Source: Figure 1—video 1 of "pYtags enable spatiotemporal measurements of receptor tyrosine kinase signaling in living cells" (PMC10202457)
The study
The authors build and test a two-part reporter for one chosen receptor tyrosine kinase. The receptor carries added tyrosine motifs (ITAMs, from the T-cell receptor), and a separate fluorescent protein, ZtSH2 (the tandem SH2 domain of ZAP70), is designed to bind those motifs when they are phosphorylated.

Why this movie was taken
It is part of the first test of the reporter, on the EGF receptor (EGFR). Mouse NIH3T3 fibroblasts, which have very little EGFR of their own, express EGFR-CD3ε-FusionRed (EGFR with three CD3ε ITAMs) and iRFP-ZtSH2. The single grey panel shows iRFP-ZtSH2 only; the receptor channel is not shown. Cells receive EGF (100 ng/mL), an EGFR ligand, and later gefitinib (10 µM, label "+Gef"), an inhibitor of EGFR kinase activity; labels in the movie mark the additions. Live spinning-disk confocal imaging. The printed clock runs from 00:00 to 22:40, apparently min:s. Scale bar 20 µm.

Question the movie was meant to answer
Does the distribution of ZtSH2 within the cells change with each treatment, and if so where and how fast?

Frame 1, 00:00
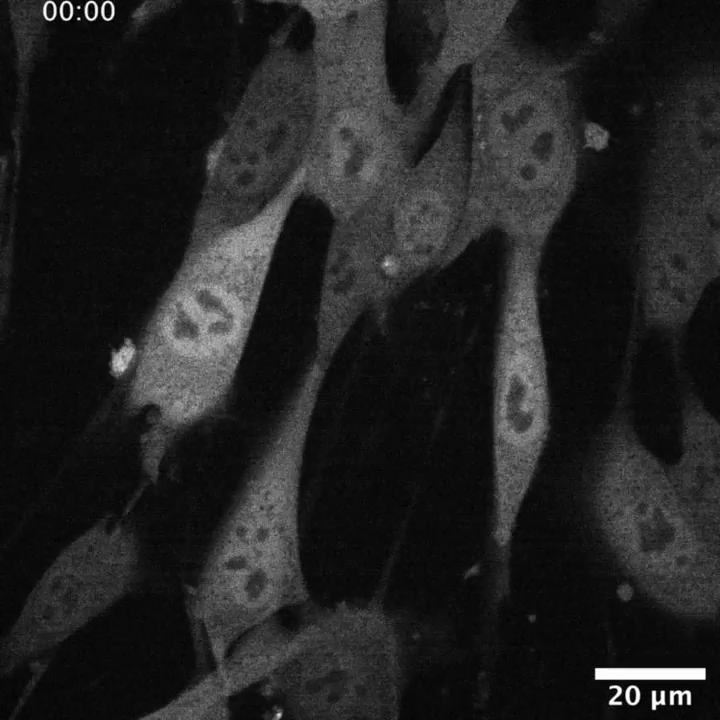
These fibroblasts carry a two-part sensor of EGFR activity. One part is EGFR with three CD3ε ITAMs on its cytoplasmic tail, which is not visible here. The other is the soluble iRFP-ZtSH2 in this channel. EGF binding normally drives EGFR to dimerise, and the paired kinase domains phosphorylate tyrosines on each other's tails. If they also phosphorylate the ITAMs, each doubly phosphorylated motif can hold both SH2 domains of ZtSH2 and draw it out of the cytosol to wherever active receptor sits. EGF should therefore test recruitment. Gefitinib, which blocks the kinase while phosphatases keep working, should test whether that binding depends on continued phosphorylation.

At the moment ZtSH2 appears mostly unbound. It fills the cytoplasm evenly out to the cell edges, with no bright rim at the plasma membrane and no clear set of endosome-like spots. It also fills the nucleoplasm, slightly more strongly than the cytoplasm in several cells, and is largely excluded from what are probably the dense nucleoli. This fits little ITAM phosphorylation before ligand, although a small bound fraction could hide beneath the cytosolic pool. Overall signal differs between neighbours, probably through differing expression, so each cell is best compared with itself over time.

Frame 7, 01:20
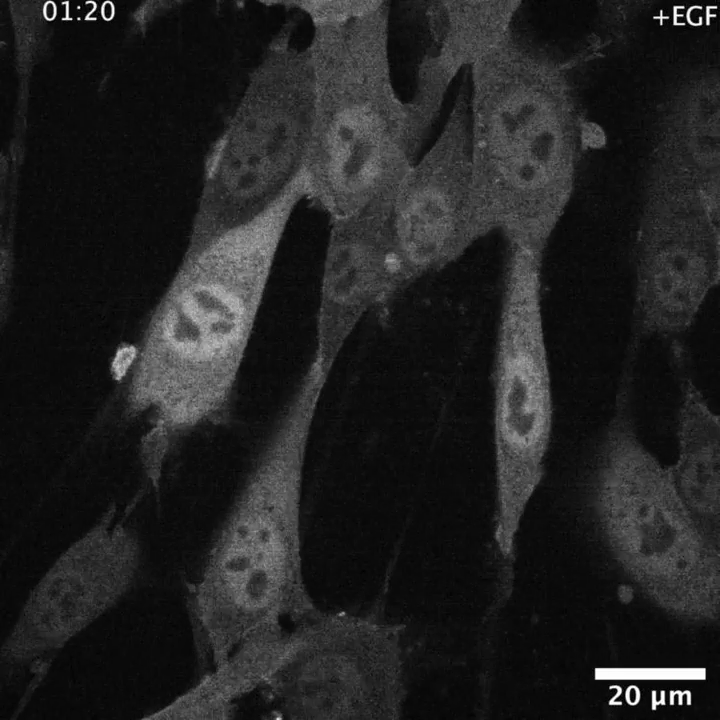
EGF has probably begun to activate the receptors, and ZtSH2 is starting to leave the cytosol for the plasma membrane. Its distribution stays steady through 01:00. By 01:20, the first view labelled +EGF, the cytoplasm has dimmed by roughly a tenth to a third in several cells while the nuclei keep their signal and so stand out more clearly. Thin, patchy ZtSH2 signal now marks some cell margins, contacts between neighbours and fine protrusions. This fits phosphorylated ITAMs on surface receptors capturing the nearest free reporter, and it would mean that ligand binding, kinase activation and SH2 docking took no more than tens of seconds.

The nuclear pool probably lags because this fairly large fusion crosses nuclear pores more slowly than it diffuses through cytosol. The cell with the most ZtSH2 has lost less than a tenth of its cytoplasmic signal, perhaps because its reporter is plentiful relative to its receptors. The large rounded cell above the spindle-shaped cell has hardly changed, and one broad cell at the edge of the group has not changed at all. A slight focus shift on EGF addition could also sharpen edges and nuclei, so recruitment is convincing only if it persists and grows. No new endosome-like spots are evident.

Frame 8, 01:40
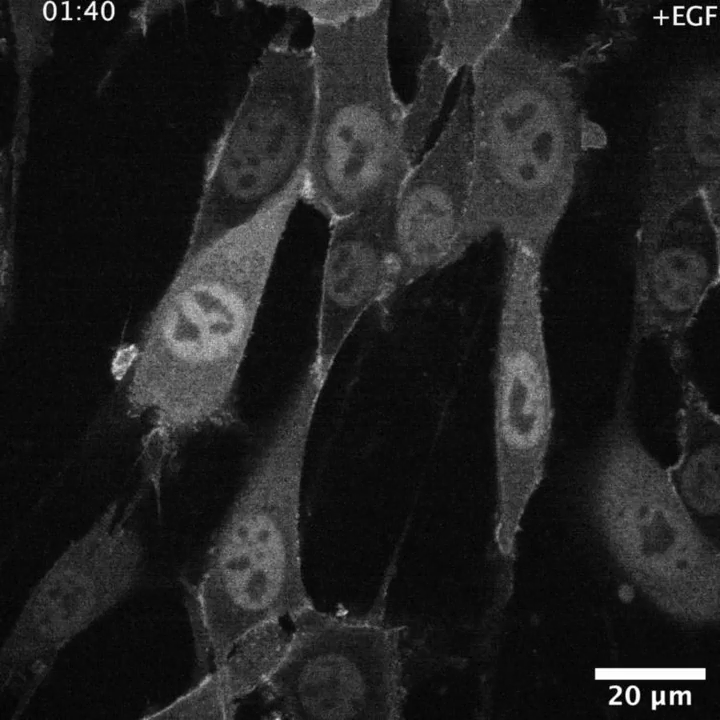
Active EGFR at the surface is now capturing ZtSH2 faster than the nucleus can resupply the cytosol. Within 20 s, the faint, patchy margins have become thin, nearly continuous lines along the plasma membrane in many cells, strongest where neighbours touch, and the cytoplasm beside them has darkened, losing about a quarter to two-thirds of its starting signal in most responding cells. Contacts probably look brightest partly because two labelled membranes lie together there. Gain at the membrane paired with loss from the cytosol fits phosphorylated ITAMs binding a limited reporter pool, and makes a focus shift alone an unlikely explanation.

The nuclei have kept nearly all their signal, so they now stand out sharply, even in cells where they barely differed from the cytoplasm before. This supports slow exit through nuclear pores.

The cell richest in ZtSH2 responds too. Its cytoplasm has lost nearly a quarter of its signal, and its ragged end now carries bright edges, although its long sides show little rim against so large a soluble pool. The large rounded cell has changed only a little, and the broad cell not at all, perhaps because they have less receptor or sloping edges. No clear endosome-like spots have appeared, so visible binding remains mainly at the surface.

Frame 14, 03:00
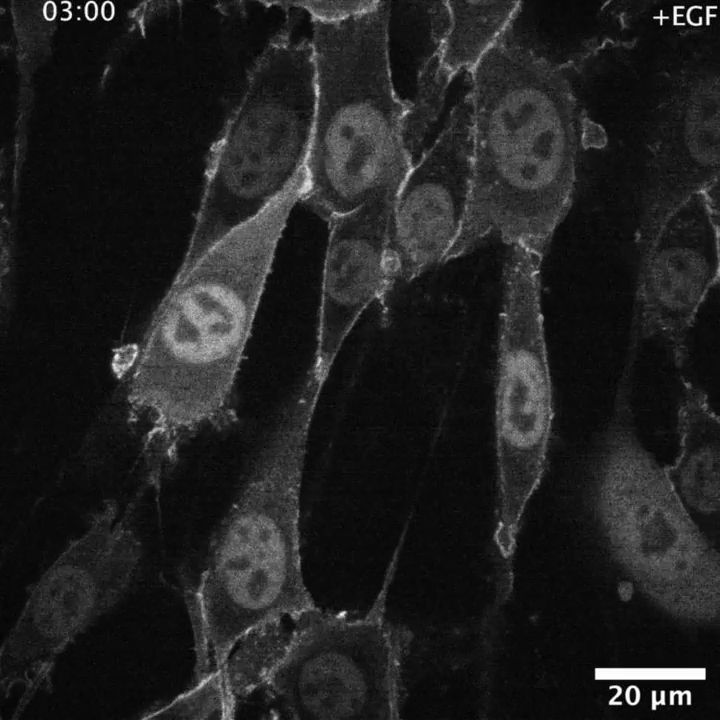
Active EGFR keeps drawing ZtSH2 to the plasma membrane, but the gain is now more gradual than the initial jump, and the nuclear reserve is starting to be drawn down too. About half or more of the cytoplasmic loss had already happened by 01:40; the rest accumulates over these 80 s. Rims thicken, most of all at contacts, while the cytoplasm of the narrow spindle cell and several neighbours darkens. Several nuclei also dim slightly, as expected if nuclear reporter leaks out to replace what membrane ITAMs capture. Bleaching is unlikely to contribute much, because the broad diffuse cell keeps its signal. A small bleb-like protrusion beside the large cell changes from filled to outlined, showing the same shift in miniature.

The ZtSH2-rich cell continues its response: its cytoplasm is now down by about 40%, and a rim emerges along its free edge. A large soluble pool therefore masks recruitment early on rather than preventing it. The broad cell stays almost diffuse, perhaps because it has little receptor.

A few specks lie just inside some margins. They could be early endosomes carrying active receptor, but membrane folds are equally possible.

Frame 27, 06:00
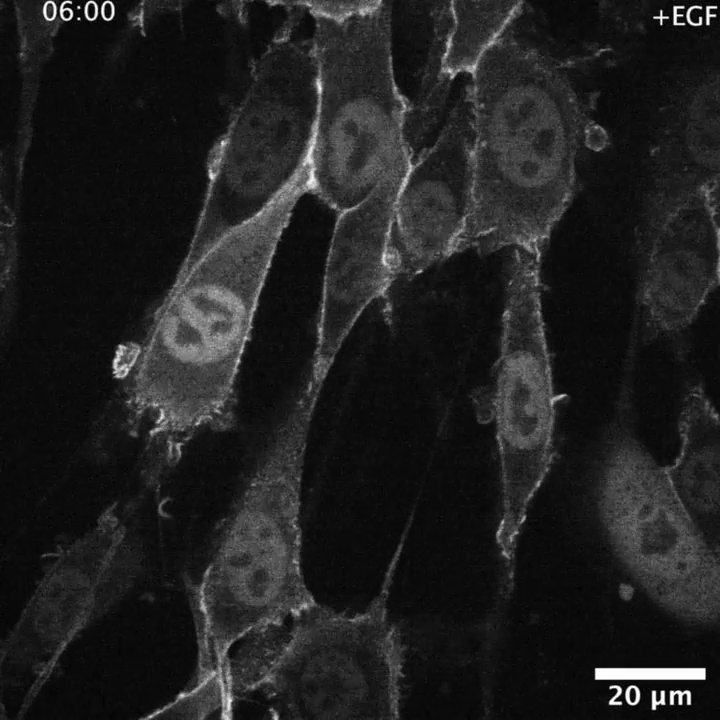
Sustained EGFR activity at the plasma membrane is now drawing down the nuclear reserve of ZtSH2, the slow phase that follows the fast loss from the cytosol. Most nuclei lose about a sixth to a quarter of their signal over these three minutes, while rims and contacts grow brighter still and the cytoplasm hardly drops further. The reporter leaving the nucleus therefore appears to end up on the membrane. In the wedge-shaped cell between its neighbours, the nucleus fades almost into the cytoplasm. This suggests that free ZtSH2 re-equilibrates across the nuclear pores as ITAMs hold the rest.

The broad diffuse cell serves as a rough internal control: its signal does not fall at all, so bleaching is unlikely to explain the losses elsewhere. The ZtSH2-rich cell still keeps a bright nucleus, consistent with its larger pool.

Some edges remodel: the large cell above the spindle cell gains fold-like margins, and the spindle cell puts out a faint bleb and a short spike. EGF-driven actin ruffling is plausible but unproven here. Fine specks become more numerous in the cytoplasm above the nucleus of the lower central cell, which could be the first endosomes carrying active receptor or grazing views of the membrane; most label stays at the surface.

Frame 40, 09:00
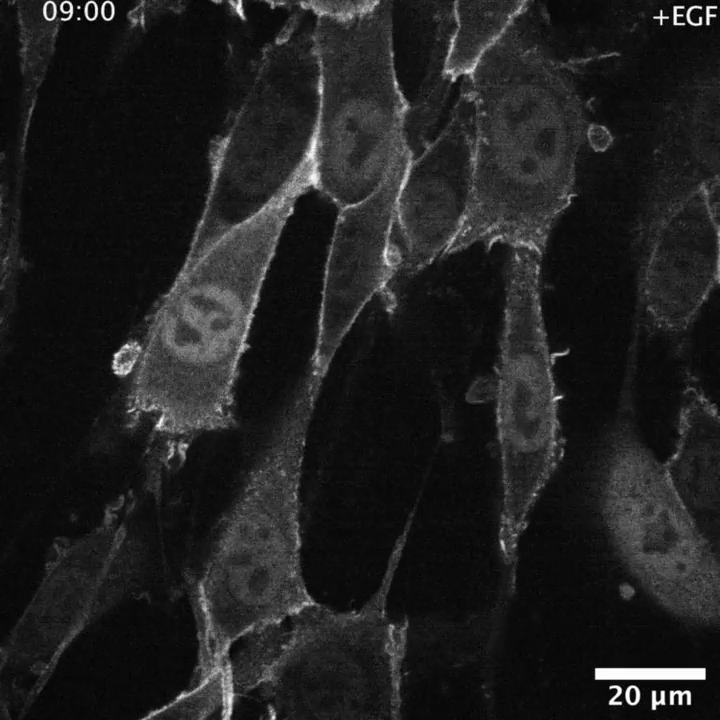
EGFR at the plasma membrane still holds ZtSH2 nearly eight minutes into EGF, while the nuclear reserve continues to drain slowly. Rims and contacts stay bright, and some still strengthen, so ITAM phosphorylation is apparently outpacing its removal by phosphatases. Nuclei fade steadily rather than in a step: several now nearly match their cytoplasm, and even the ZtSH2-rich cell's nucleus dims while its cytoplasm hardly changes. That loss of nuclear contrast supports slow re-equilibration of free reporter across the pores. The diffuse cell has kept its signal since before EGF, which argues against bleaching as the cause.

Fine specks become still more evident in the cytoplasm of the lower central cell, around and above its nucleus, and near the lower margin of the large cell above the spindle cell. Early endosomes carrying phosphorylated receptor are plausible at this time, but grazing views of folded membrane would look similar.

The spindle cell's bleb enlarges and it gains a second spike, so its surface is still remodelling.

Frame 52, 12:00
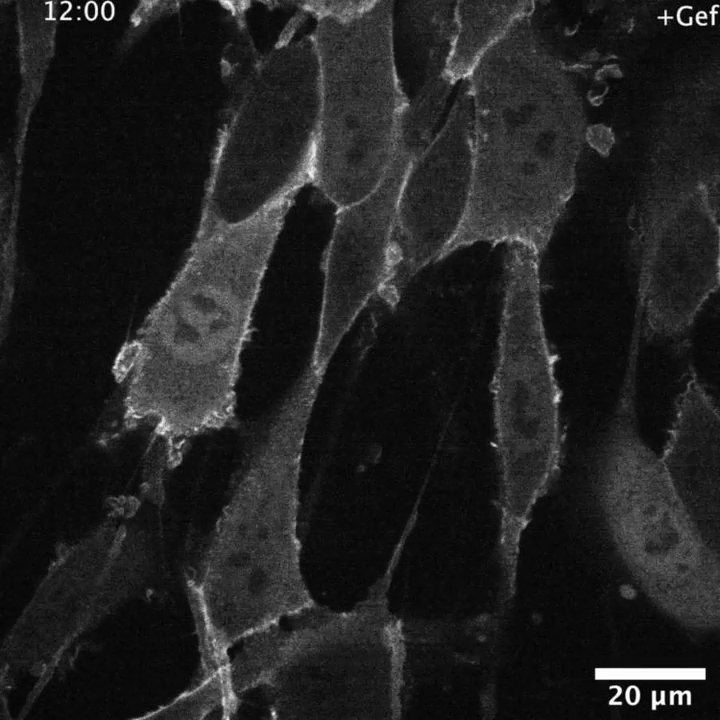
Gefitinib appears to be shutting down EGFR's kinase, so phosphatases are beginning to erase the phosphorylated ITAMs and release ZtSH2 into the cytosol. Until 11:00 the EGF pattern changes little, apart from slow nuclear fading. From 11:20, the first view labelled +Gef, cytoplasm starts to brighten in most responding cells, most clearly in the wedge-shaped cell and the cell above it. By 12:00 the wedge-shaped cell's cytoplasm exceeds its nucleus, partly because the nucleus had already been drained. The nuclei themselves do not gain. Filling of the cytosol before the nucleus mirrors the EGF response and fits slow passage through nuclear pores.

Release has only begun. Several contacts weaken, but other rims are nearly unchanged, the spindle cell keeps a sharp outline, and the ZtSH2-rich cell keeps a frilled bright edge; in both of these cells the nucleus still exceeds the cytoplasm. Many receptors probably remain phosphorylated, although folded membrane could also concentrate signal. Specks in the lower central cell become less distinct, through release or masking by brighter cytosol.

The spindle cell's bleb disappears in the first gefitinib view, probably through a focus shift on addition. The diffuse cell shows no comparable cytoplasmic gain, arguing against a general brightness change.

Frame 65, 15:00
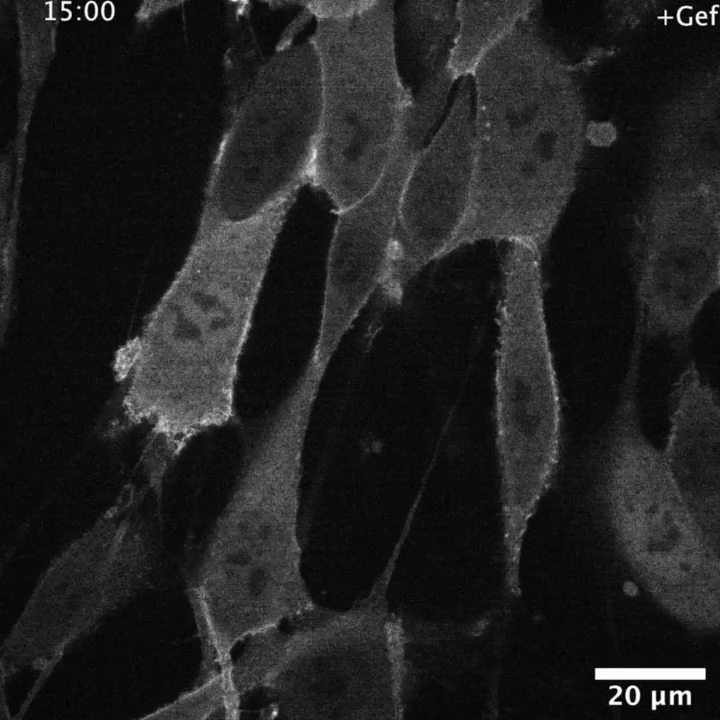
With gefitinib blocking EGFR's kinase, phosphatases probably continue to strip the ITAMs, and this is when much of the ZtSH2 leaves the plasma membrane. The cytoplasm brightens steadily in these three minutes, and by 15:00 most responding cells have regained over half of what they will lose to view from the membrane if the trend holds. Rims fade gradually: the large cell's free edge almost merges with its cytoplasm, and the lines around the wedge-shaped cell thin. Small membrane-bound protrusions beside the wedge-shaped and large cells change from outlined to filled, reversing in miniature what EGF did to them earlier.

Nuclei stop draining but have scarcely begun to refill. The ZtSH2-rich cell's nucleus now nearly matches its cytoplasm, leaving only nucleoli distinct, because the cytoplasm has risen to meet it; the wedge-shaped cell's nucleus has fallen clearly behind its cytoplasm.

Release remains incomplete at contacts, along the spindle cell's margin, which keeps a sharp bright outline, and at the ZtSH2-rich cell's frilled end, through residual phosphorylation or stacked membrane. The spindle cell's edge loses its thick bright spikes, perhaps because less EGFR signalling reaches actin, though lost membrane label would also hide them.

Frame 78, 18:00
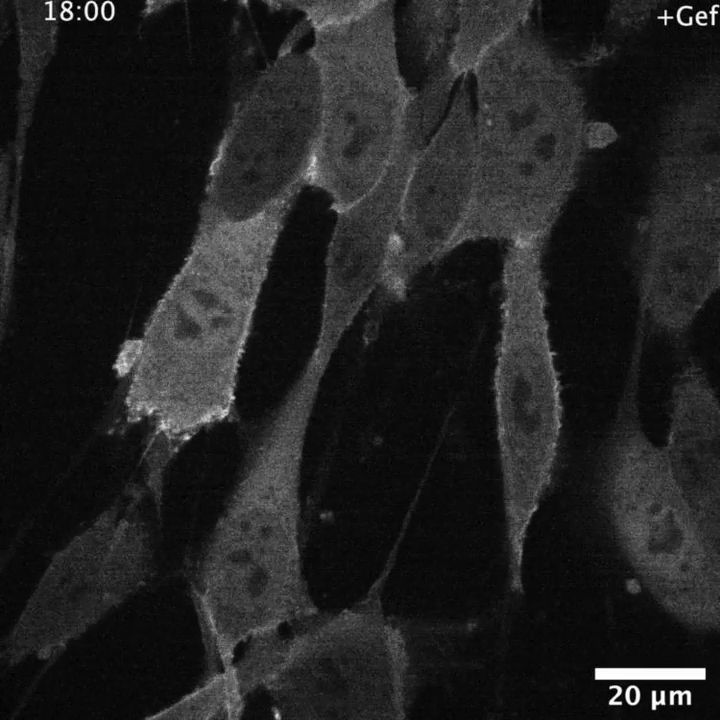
With gefitinib still blocking EGFR's kinase, phosphatases are probably removing much of the remaining accessible ITAM phosphorylation, so ZtSH2 release continues at a declining pace with no new burst. Around the wedge-shaped cell and along the large cell's lower margin, membrane lines fade further into the cytoplasm. One free edge of the ZtSH2-rich cell thins, and the protrusion beside it gradually changes from lacy to more evenly filled, as expected when reporter leaves membrane for cytosol.

Nuclei now refill visibly, by several per cent to a sixth in three minutes, and nucleoli stand out better in the large and lower central cells. The wedge-shaped cell's nucleus gains some signal but remains darker than its cytoplasm. Nuclear entry thus trails release by minutes, although a small focus change could also sharpen nucleoli.

The frilled end, the spindle cell's outline and some contacts stay bright, through residual binding or folded membrane. Short, fine spikes line the spindle cell, thinner than the bright ones seen under EGF. Its surface therefore still protrudes in gefitinib, and a link between EGFR signalling and the loss of the thicker spikes stays unproven.

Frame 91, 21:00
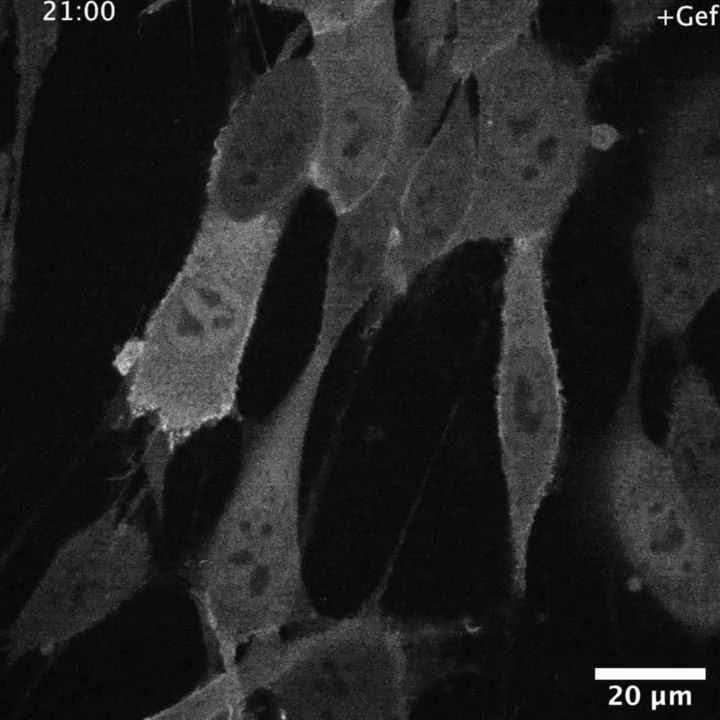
ZtSH2 is approaching a plateau ten minutes into gefitinib: with EGFR's kinase blocked, most of the reporter that can leave the membrane has probably already done so. The cytoplasm gains only a little in these three minutes, most in the lower central cell, and rims thin marginally. Along the wedge-shaped cell's free edge the line has almost returned to its pre-EGF faintness, with traces left at its contacts. The spindle cell keeps a continuous bright outline and the ZtSH2-rich cell its frilled end and one bright side. A resistant fraction therefore remains in the two cells that hold the most reporter, through residual ITAM phosphorylation or simply folded and doubled membrane.

Nuclei keep refilling slowly, but recovery is incomplete. Before EGF the nuclei were the brighter compartment in most of these cells; now the spindle, lower central and wedge-shaped cells' nuclei sit below their cytoplasm, and the large cell's nucleus roughly equals it. Slow nuclear entry could explain the deficit, although a small focus change probably sharpens some outlines and nucleoli.

The small protrusion beside the large cell stays filled rather than outlined, consistent with most reporter there being soluble again.

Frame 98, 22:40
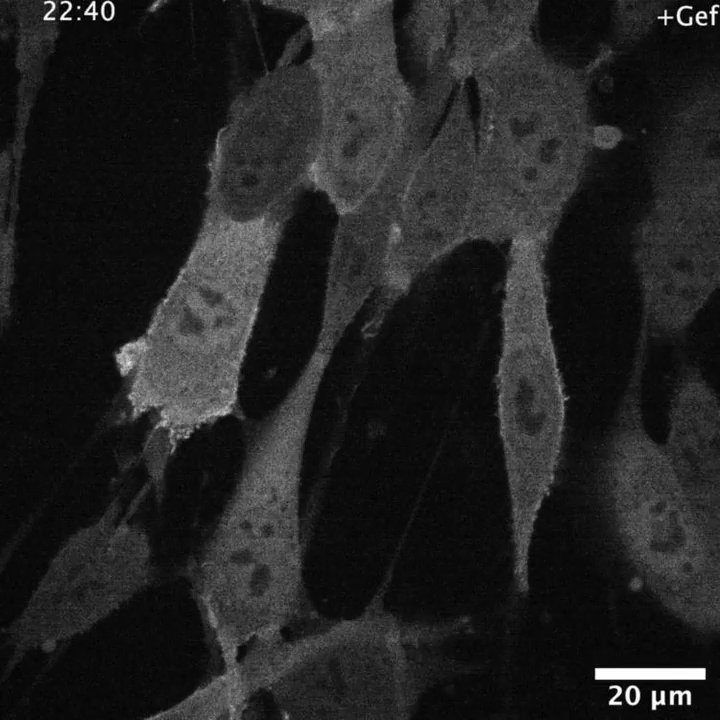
ZtSH2 stays near its plateau to the end of the movie, more than eleven minutes into gefitinib, so release and rebinding now appear nearly balanced at low ITAM phosphorylation. The cytoplasm remains filled and changes by only a few per cent. The wedge-shaped cell's free edge is back to about its pre-EGF appearance, and its contacts show only traces. The spindle cell keeps its bright outline and the ZtSH2-rich cell its frilled end. A reporter-only view cannot tell whether that remnant is phosphorylated receptor or folded membrane.

The nuclei of the spindle, lower central and wedge-shaped cells still sit below their cytoplasm, so the initial nuclear distribution has not fully returned. In the ZtSH2-rich cell the nuclear outline blends into the cytoplasm, but a small focus change is as likely as further entry. The protrusion beside the large cell remains evenly filled.

Overall, EGF drew ZtSH2 to the plasma membrane within tens of seconds, and gefitinib largely reversed this over minutes. That fits recruitment that needs continuing EGFR kinase activity, with nuclei responding more slowly. Endosomal recruitment remains unproven.

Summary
EGF-bound EGFR should phosphorylate its own ITAMs, which then capture ZtSH2 from the cytosol. Kinase and phosphatases together set how much is held. Before EGF, ZtSH2 filled cytoplasm and nucleoplasm, with no clear membrane rim. At 01:20, the first view labelled +EGF, patchy margins appeared. By 01:40 many cells had nearly continuous rims and had made about half or more of the cytoplasmic loss reached by 03:00, while their nuclei stayed bright. From 03:00 to about 11:00 rims persisted or strengthened and nuclei lost roughly a third to a half of their signal, probably because nuclear reporter leaked out to replace bound reporter. Bleaching is an unlikely cause, since one unresponsive cell kept its signal over this time.

From 11:20, the first view labelled +Gef, cytoplasm brightened gradually, reaching half of its eventual regain about one and a half to three and a half minutes later in most cells, as rims faded. This is expected if phosphatases erase ITAM phosphorylation once the kinase is blocked. Nuclei kept low until about 12:00–16:00, then refilled slowly; distribution was near a plateau by 21:00. Reversal was incomplete: the spindle cell's outline and the ZtSH2-rich cell's frilled end stayed bright, and nuclei no longer exceeded their cytoplasm in most cells.

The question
Yes, distribution changes with each treatment, and the movie answers this clearly for location and approximate speed. EGF moves ZtSH2 from cytosol to plasma membrane within about 20–40 s for the first half (compare 00:00, 01:20, 01:40 and 03:00), with nuclear loss over minutes (03:00 to 09:00). Gefitinib starts to return it within a minute of its label (11:20 to 12:00), but most of the return takes several minutes (15:00, 18:00, 22:40). Dependence on EGFR kinase activity is well supported, though the receptor is unseen and there is no vehicle control here. Dependence on the ITAM is supported by another movie of the same paper (Figure 5—video 1): with EGFR carrying SLP76 motifs instead, ZtSH2 stays diffuse after EGF while the reporter for those motifs, VISH2, leaves the cytosol. Endosomal recruitment is unresolved, and one broad cell barely responds.

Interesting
1. The nucleus acts as a slow reservoir: it lags the cytosol by minutes after both drugs. Slow passage through nuclear pores is likely (fairly confident), since passive crossing slows steeply with protein size, with 40–60 kDa often given as an effective limit (PMC9437005). The nucleus-to-cytoplasm ratio would therefore mislead over the first minutes. Photobleaching the nucleus and timing its recovery would measure exchange; a nuclear-excluded ZtSH2 should simplify the kinetics.

2. Surface recruitment persists for about ten minutes, with specks growing modestly in only some cells. In the paper's HEK293T cells with endogenously tagged EGFR (Figure 6—video 1), the receptor becomes largely punctate within about five minutes of EGF and surface ZtSH2 fades. High receptor expression and saturation of clathrin uptake, as modelled for high EGF (PMC2377235), could explain the difference, as could cell type (uncertain). Imaging the receptor here with an early-endosome marker, over a range of expression levels, would help separate these.

3. Response size and reversal differ between cells: one broad cell stays diffuse, while the spindle and ZtSH2-rich cells keep bright edges in gefitinib. Receptor-to-reporter ratio probably explains the first (moderately confident), and the ratio of the two parts is known to affect response amplitude (PMC12356409); residual phosphorylation or folded membrane could explain the second (unsure). Receptor intensity, a general membrane dye and phospho-ITAM staining would test both.

